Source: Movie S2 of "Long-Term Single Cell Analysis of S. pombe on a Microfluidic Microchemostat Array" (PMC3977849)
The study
The authors grow wild-type fission yeast (Schizosaccharomyces pombe, strain 972 h-) in YES + 2% glucose as a monolayer in microfluidic chambers, image them with a 40X objective, and use software to segment cells, follow them, detect divisions and build lineages. No fluorescent marker is used; images are taken slightly out of focus so that the septum looks bright and the cell contour black.

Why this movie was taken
It displays the output of the segmentation and tracking software drawn over the images. Green outlines: cell contours in the current frame. Blue outlines: cell positions in the previous frame. Pink outlines: recently divided cells. Red crosses: new pole of the cell. White cells: newly seeded in the tracker (untracked cells are re-seeded every 50 frames). The view appears to be one of the five lanes of a chamber (not stated). In the described experiments, images were taken every minute; the interval and temperature for this movie are not stated. No clock or scale bar.

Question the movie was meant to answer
How are individual cells outlined, followed from frame to frame and marked at division as they grow and move in the chamber?

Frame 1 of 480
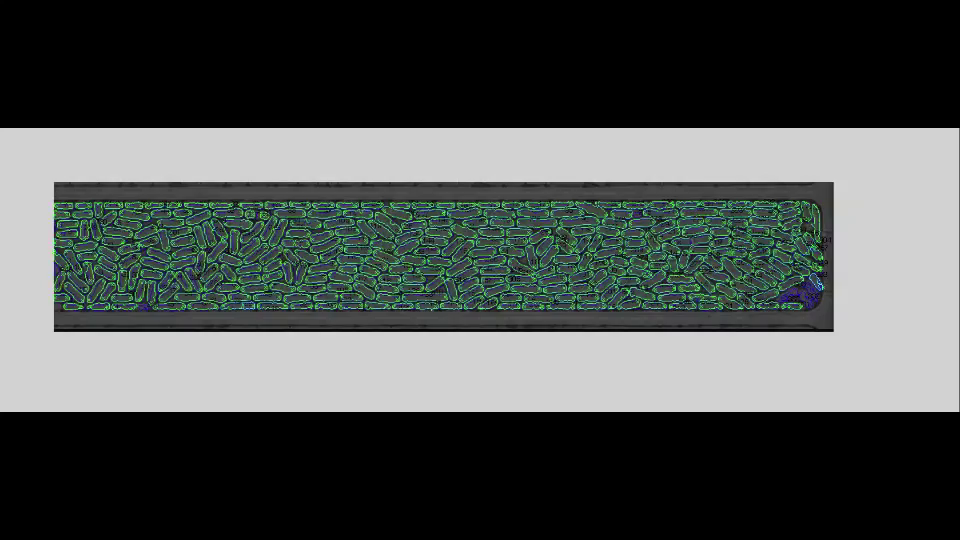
The lane holds a crowded monolayer of wild-type fission yeast, walled rods that from other work are known to keep a nearly constant width and grow only at their tips. There, Cdc42-guided actin delivers wall-building enzymes while turgor extends the cell. Growth normally resumes at the old end after division and starts later at the new end, the one made by the last septum. At roughly double its birth length, a cell stops elongating, contracts an actomyosin ring at its middle, builds a septum and splits into two similar daughters. Rich glucose medium should keep this cycle running. The experiment asks whether each cell can be outlined, followed and linked to its daughters while this growth displaces its neighbours.

The population is already close to confluent, with rods nearly touching and only small gaps between them. Cells have similar widths but clearly different lengths, as expected of an asynchronous population. Those beside the side walls lie parallel to them, while many inside lie obliquely or crosswise, so packing probably reflects both wall confinement and mutual pushing. Most rods have their own contour, but one corner of the rounded lane end is poorly resolved. A single frame cannot show growth rate or flow direction.

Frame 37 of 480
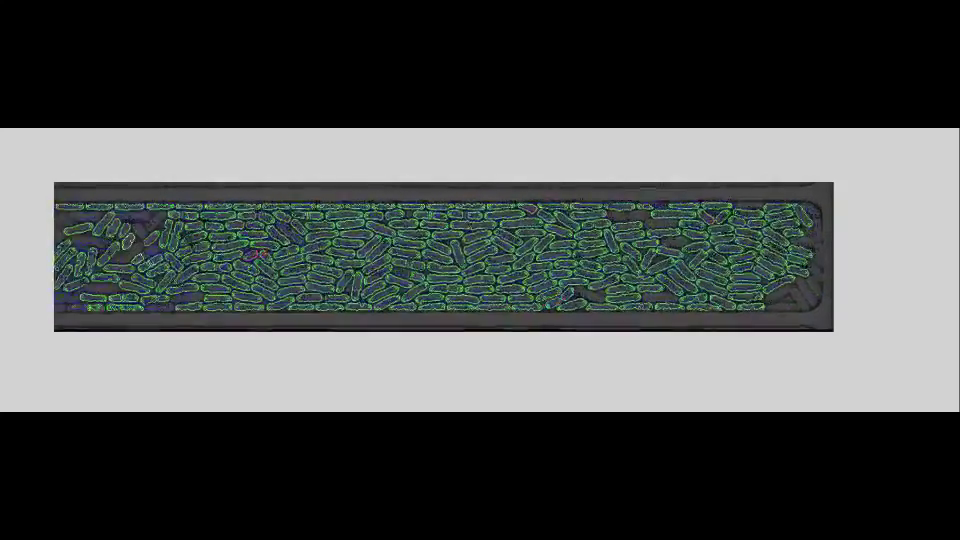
Tip growth is turning the packed monolayer into an outward flow. Rods far from the closed end move together toward the outer edge of the view, by more than a cell length over the first dozen frames, while cells against the rounded end barely shift. Displacement rises in proportion to distance from that end, and the colony stretches along the lane by about 20% in 36 frames. This is what cumulative elongation would produce: the closed end blocks expansion, so each cell is carried by the growth of all those behind it. Medium drag could contribute, but it would not naturally give this proportional gradient. The lane runs out of view, so its opening is not seen.

The advance includes two abrupt single-frame steps, at frames 16 and 37. At the first, many outlines near the outer edge vanish at once. Faint rods remain in the blank areas, so the tracker has lost cells there rather than cells dying. The poorly resolved closed-end corner likewise holds unoutlined rods. By frame 37 at least one cell near the outer edge is newly seeded.

Scattered cells are marked as recently divided, including an adjacent pair inside the lane, consistent with asynchronous cycling under crowding.

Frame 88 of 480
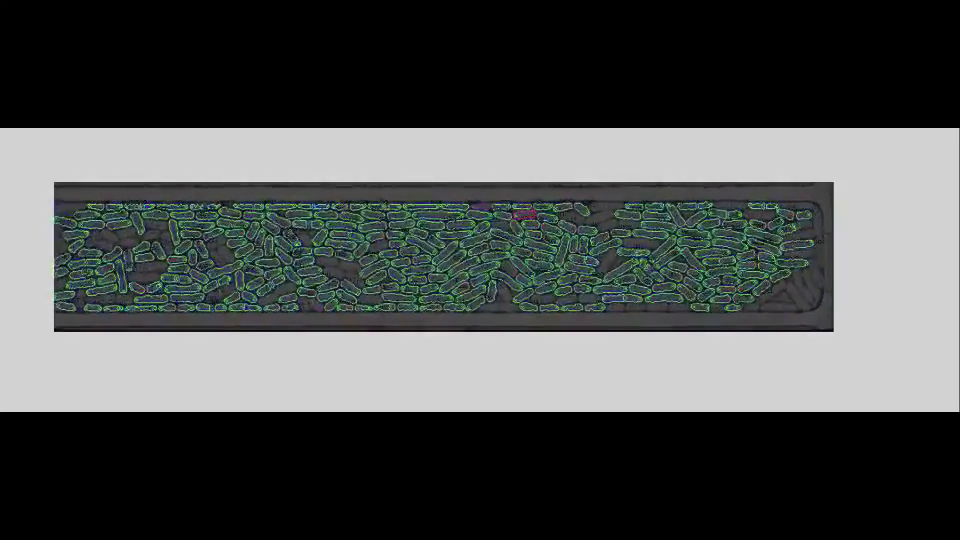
Growth keeps stretching the colony outward, by about 26% along the lane in 51 frames. Near the outer edge of the view, a crosswise rod travels at least two cell lengths between frames 63 and 88 without turning much, while the corner rods at the closed end barely shift and a mid-lane patch drifts by an intermediate amount. That gradient still favours growth accumulating with distance from the closed end.

Two single-frame steps, at 58 and 79, again 21 frames apart, stretch the whole lane in proportion to depth, and each is followed by several frames of slower motion. Such even spacing is not expected of random jamming and slip. It points to something imposed on the cells or on the images, such as a regular disturbance of the chamber or uneven image timing. At 58 another large group of outer rods loses its outlines, supporting the idea that abrupt displacement defeats the tracker. Faint rods persist in most blank patches and ride along with their neighbours.

Division marks are scattered from near the closed end (for example at 71) to the outer part of the lane, and one lies near a side wall at 88, so cycling continues throughout.

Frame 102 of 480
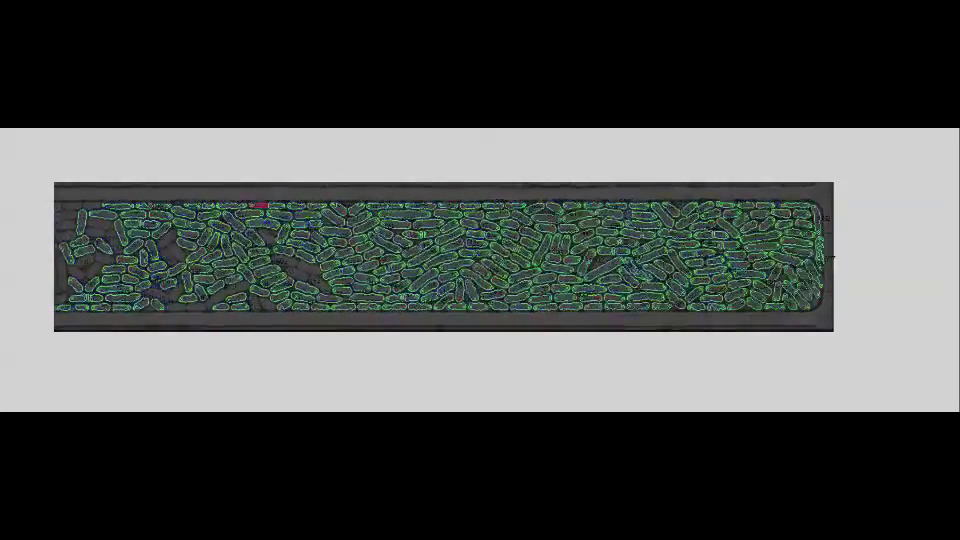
Growth keeps pushing the packed cells outward, stretching the lane by about 8% in 14 frames. Roughly a third of this comes in one frame, at 99, when the whole colony advances in proportion to its distance from the closed end; a crosswise rod near the outer edge of the view moves by most of a cell length. Motion is then slow for several frames. This step comes 20 frames after the last, so the regular spacing again argues against chance jamming, although a periodic chamber disturbance and uneven image timing both remain possible. Some outer rods lose their contours here but are still faintly visible, a tracking loss rather than death.

Between frames 101 and 102 the tracker outlines densely packed rods throughout the closed end and its once-blank corner. This fits re-seeding of cells that were already there, not sudden proliferation. Blank patches toward the outer edge are left unrecovered. One contour strays past the end wall and is probably an error.

Division marks appear beside both side walls and in the interior, so crowding has not stopped cycling. The newly seeded cells' earlier ancestry remains unknown.

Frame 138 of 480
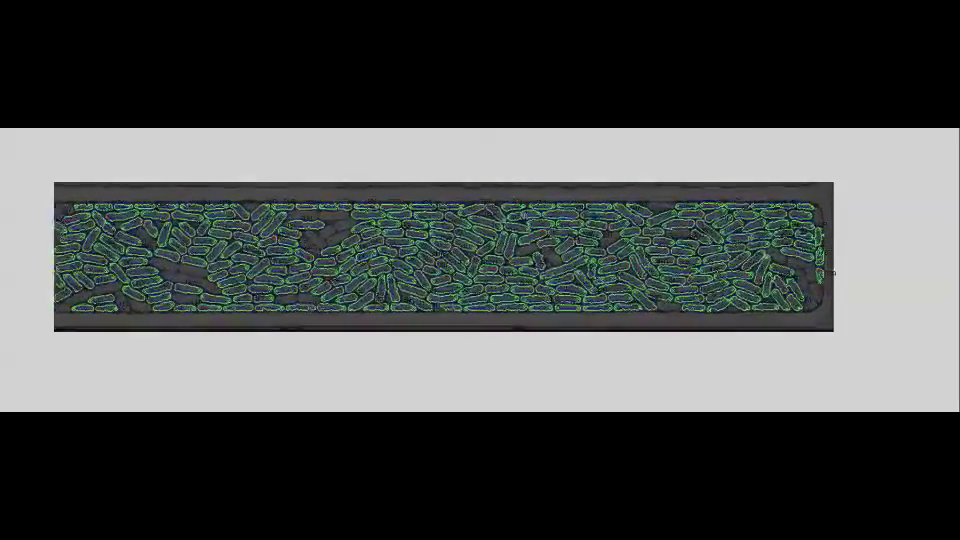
Growth is still emptying the visible lane from behind, replacing its outer cells with those born deeper inside. The colony stretches by about 22% in 36 frames: an unoutlined patch about a third of the way in from the outer edge rides outward with its neighbours by roughly four cell lengths or more, while a thin row of rods remains against the rounded end. Cells beside the side walls advance as far as those in mid-lane, so the colony slides as a plug with little sign of wall drag. One step comes at frame 120, 21 frames after the last, with many displaced previous outlines, followed by slow frames. Outside the steps the flow is fairly steady.

The outer part of the lane looks better outlined at 138 because tracked cells have been carried into it, not because new cells suddenly arose there. Deeper in, new unoutlined patches appear beside one side wall and, by 138, in a closed-end corner; these are probably more tracking losses.

Division marks recur through the interval, including several interior sites at 120 and 129 and others until 137, so asynchronous cycling continues.

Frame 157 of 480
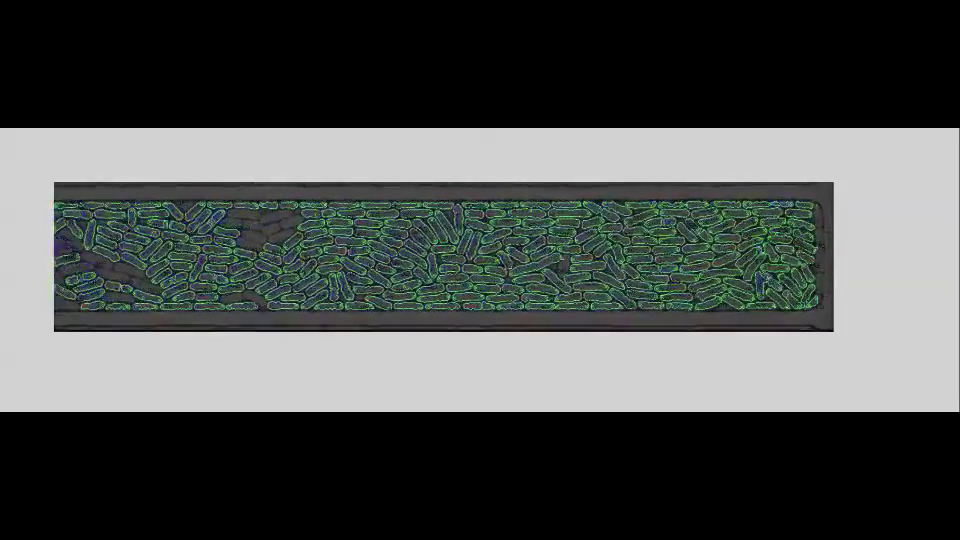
Elongation throughout the packed lane continues to carry cells outward, stretching the colony by about 11% in 19 frames. Displacement builds with distance from the closed end: the large unoutlined patch nearest the outer edge moves about three cell lengths, the next one in about two, and rods against the rounded end hardly shift. One step comes at frame 141, 21 frames after the last, followed by about three frames of near-pause and then steady drift. Steps this regular, each partly repaid by slower motion, look imposed by the chamber or the image series rather than by random jamming of cells.

Closed-end rods and a mid-lane patch regain contours by frame 151, about 50 frames after the last such recovery, strengthening the case for periodic re-seeding rather than a burst of births. Patches nearer the outer edge are not recovered although packed rods remain visible in them; seeding may be restricted to deeper regions or may fail there. One rod inside a patch loses its contour by 154.

Division marks are few here but appear at mid-lane at 140 and 146, near the closed end at 147 and beside a side wall at 152, so cycling continues.

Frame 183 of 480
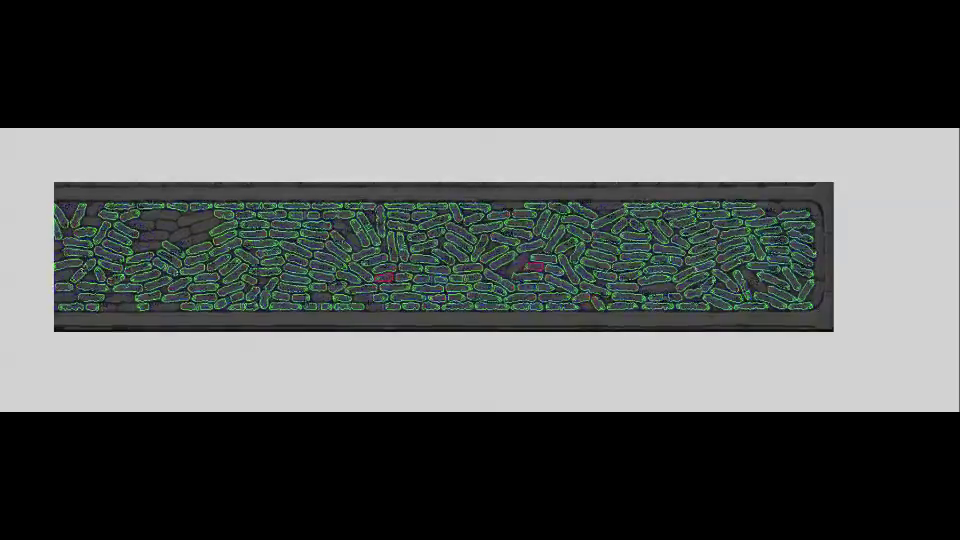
Elongation along the whole lane is still stretching the packed colony outward, by about 16% in 26 frames. The large unoutlined patch advances about three cell lengths, a mid-lane group of crosswise rods slightly less and a deeper gap about two, while rods at the rounded end barely move.

Two of the regular steps, at 162 and 182, fall inside this interval, so it overstates the growth rate: taken alone it would imply doubling in about 120 frames. From one step to the next, which averages over both step and pause, the colony here doubles in roughly 130 frames. At the study's usual one-minute interval, not confirmed here, that is a little over two hours, plausible for fission yeast in rich medium. Both steps shrink in proportion toward the closed end, as they would if a few frames' growth appeared at once or the whole colony briefly expanded.

The patch's rods remain packed and visible as they travel, so they are untracked, not dead. Contours also disappear near the closed end, where rods remain visible.

Division marks appear in the outer part of the lane at 166, by a side wall at 170 and at two interior sites at 183, so asynchronous cycling continues.

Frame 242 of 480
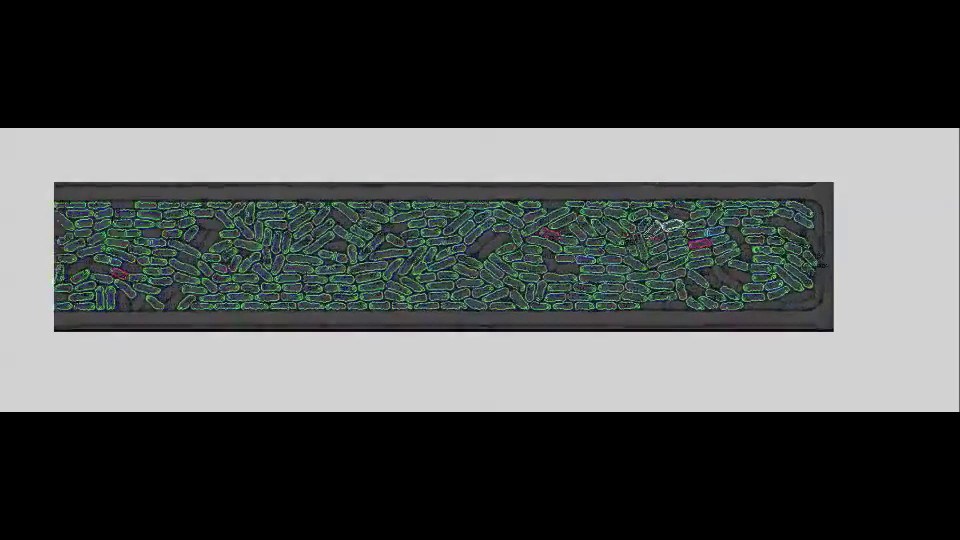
Elongating cells are pushing the large untracked group out of the visible lane. Its packed rods reach the outer edge by frame 203 and persist there to 222; by 232 only a faint remnant is left beside one side wall, and outlined cells from deeper inside have taken most of its place. The group is carried out of view, not lysed. The colony stretches by about 30% in 59 frames, a somewhat slow stretch equivalent to doubling in about 155 frames, partly because only two of the regular steps, at 203 and 224, fall within it. In the frames just after 182 the advance is slow, less than a cell length in ten frames even far from the closed end.

Near the outer edge, most rods by 242 lie along the lane, where many had been oblique. Flow and side-wall confinement may align them, though three crosswise neighbours travel outward side by side without turning.

Contours fill in near the closed end by 203, again matching re-seeding, then disappear in a corner and an inner patch where faint rods remain. New seeds toward the outer edge at 203 weaken the suggestion that seeding is confined to deeper regions. Some outer rods lose their outlines at the 224 step.

Division marks from the outer part of the lane to near the closed end, including three separate sites at 242, show that asynchronous cycling continues to supply the flow.

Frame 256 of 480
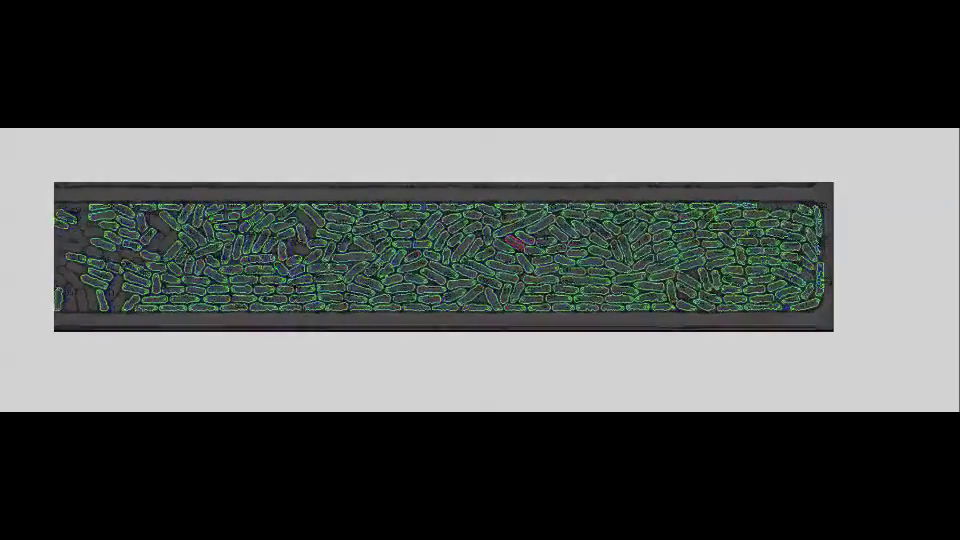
The packed cells keep elongating and carrying one another outward, by about two cell lengths near the outer edge of the view, while rods at the rounded end barely move. The colony stretches by about 8% in 14 frames. A quarter of this comes in one frame, at 245, another of the steps that recur every 20-21 frames; the motion then nearly pauses and climbs back to its usual pace within about six frames.

Many outer rods lose their contours in that same frame, 245, but stay visible, closely packed and drifting together: another tracking loss, not lysis. A recently divided cell marked there at 242-244 appears to be among them, so its lineage is probably cut short.

Deeper rods regain contours by 251, about 50 frames after the last recovery, again fitting re-seeding. The patches near the outer edge stay blank, reviving the idea that seeding is limited there. Narrow outlines along the end wall probably trace its edge as well as cells.

Division marks at mid-lane, in the outer part of the lane at 249 and near the closed end at 251 show that cycling continues throughout.

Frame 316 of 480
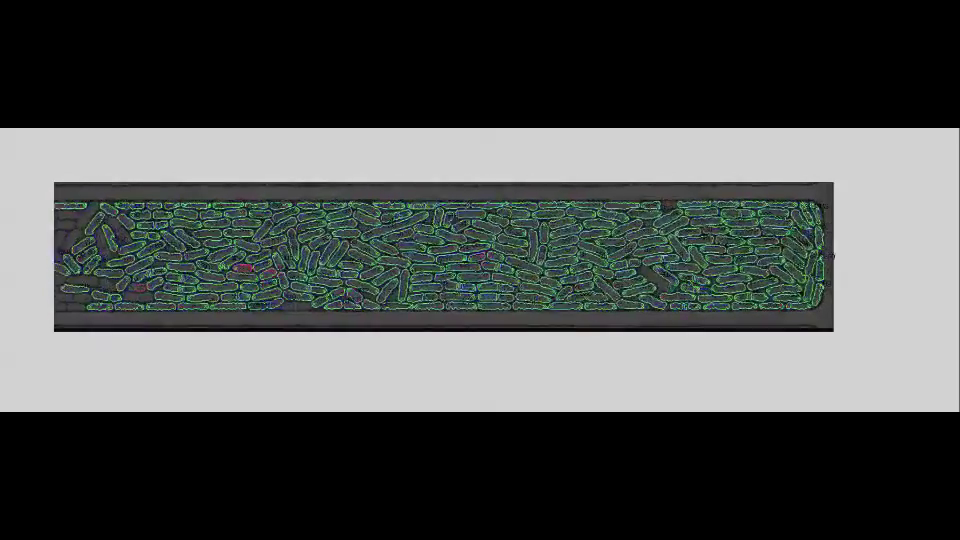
Growth throughout the lane has now carried the untracked cells left near the outer edge at 256 out of view. Between 256 and 276 their faint rods leave and tracked cells from deeper inside replace them. Much of the better alignment there arrives the same way: rows already lying along one side wall slide outward, which weakens the emphasis on rods rotating on the way out.

The colony stretches by about 37% in 60 frames, equivalent to doubling in about 133 frames, or 2.2 hours at the unconfirmed one-minute interval, so growth has not slowed. Steps come at 265-266, 286 and 307, keeping the regular spacing. One oblique rod moves about three cell lengths outward from 286 to 316 without turning much; it seems slow until 296 because those frames follow a step, and faster later because they include one.

Closed-end contours recover by about 302, fitting 50-frame re-seeding, but a few new seeds in that corner at 276 break the rhythm. Tracking fails again near the outer edge in the single frame 307, with packed rods still visible.

Division marks at 316 include two neighbouring short cells, probably sisters, and others up to mid-lane, so cycling continues.

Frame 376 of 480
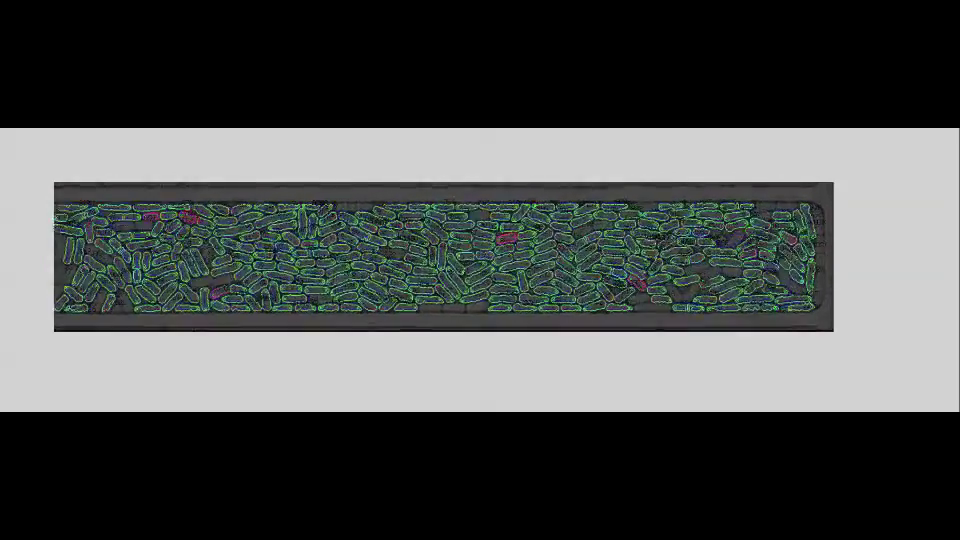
Elongating cells keep driving the colony outward, stretching it by about 35% in 60 frames, equivalent to doubling in nearly 140 frames, close to the pace of the previous interval. A patch near the outer edge of the view advances about two cell lengths between frames 326 and 346, and a gap beside one side wall about three from 346 to 376; both outpace the closed-end rods. Steps at 328, 349 and 369 keep their 20-21-frame rhythm.

Alignment near the outer edge proves temporary: rows lying along the lane at 336-346 are largely replaced in the interior by oblique and crosswise rods from deeper inside by 366-376, while rods directly against the side wall stay lengthwise. Order at the outer edge therefore depends largely on what arrives there, and flow alone does not align the rods.

Many outer rods lose contours at the 349 step, remain faintly visible at 366 and have mostly been carried out of view by 376. Deeper outlines recover by about 351, fitting the 50-frame re-seeding, but some are lost again by 376.

Division marks are frequent, from the outer part of the lane to near the closed end, so cycling remains asynchronous.

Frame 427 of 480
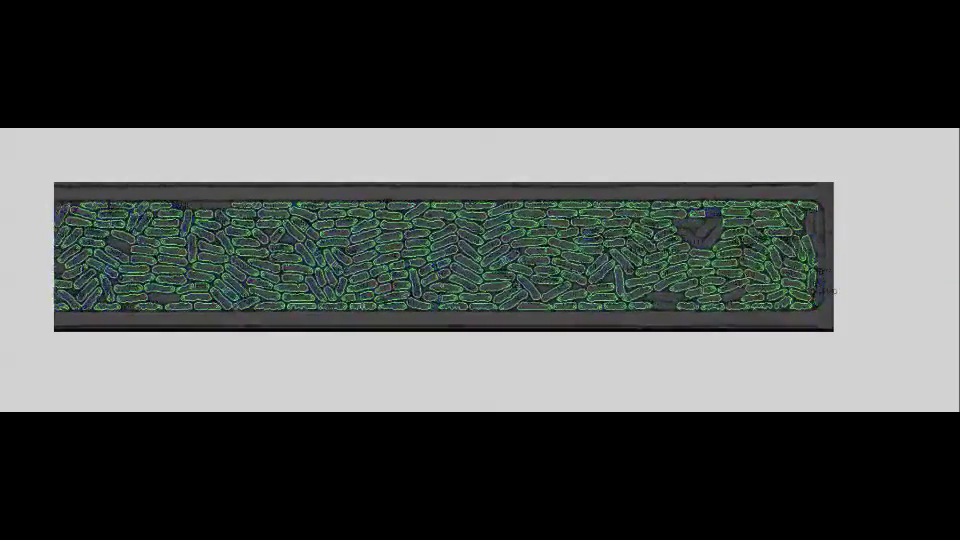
Cell elongation keeps pushing the colony outward at an undiminished pace. The lane stretches by about 33% in 51 frames, equivalent to doubling in about 125 frames, or roughly two hours at the unconfirmed one-minute interval. Cells from the outer quarter leave the view, rods at mid-lane advance several cell lengths, and rods at the rounded end shift far less. Steps at 390 and 411 keep the usual rhythm, and cells beside the walls keep pace with those in the middle, so the colony again moves as a plug.

Contours thin out near the closed end until the late 390s, then fill in by 401, too fast for growth and again matching 50-frame re-seeding. Two rods meeting in a V appear in a formerly blank patch, drift outward by roughly one cell length and lose their contours again by 425-427, though still faintly visible. Because they move slowly, fast displacement cannot explain every tracking loss; angled contacts may also confuse segmentation.

Division marks occur near both ends at 385, at three sites including a closed-end corner at 393, and at mid-lane or beyond at 411 and 419. None is evident at 427, but single frames cannot show arrest.

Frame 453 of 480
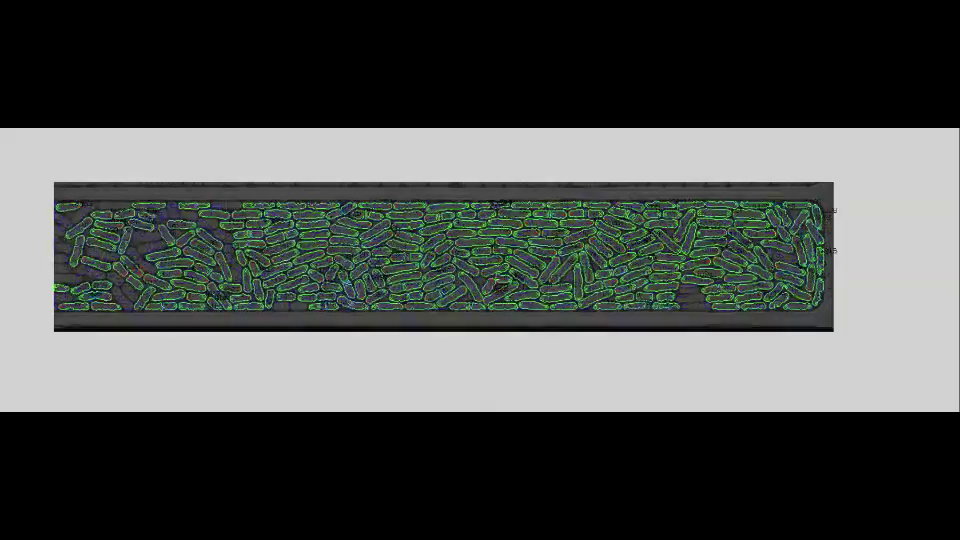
Elongation along the lane keeps feeding the outward flow, stretching the colony by about 16% in 26 frames. A crosswise rod near the outer edge of the view is carried about three cell lengths with its neighbours, while rods at the rounded end barely shift. The interval contains two of the regular single-frame steps, at 432 and 452, each nearly 3% of the lane or more, so its apparent doubling in about 120 frames overstates a growth rate that probably has not changed.

By 452-453 the deep patch and the end-wall rods have regained contours together, again fitting 50-frame re-seeding. In the outer part of the lane, by contrast, many rods lose theirs at the 432 step and again at 452, but remain faintly visible and packed, so the abrupt displacement probably defeated the tracker without killing cells.

Division marks are sparser than in the preceding intervals but continue at several sites, including one about two-fifths of the way in from the outer edge at 440. Tracking gaps may hide others. Two short end-to-end rods near the outer edge at 453 are possibly sisters, suggesting that cycling continues.

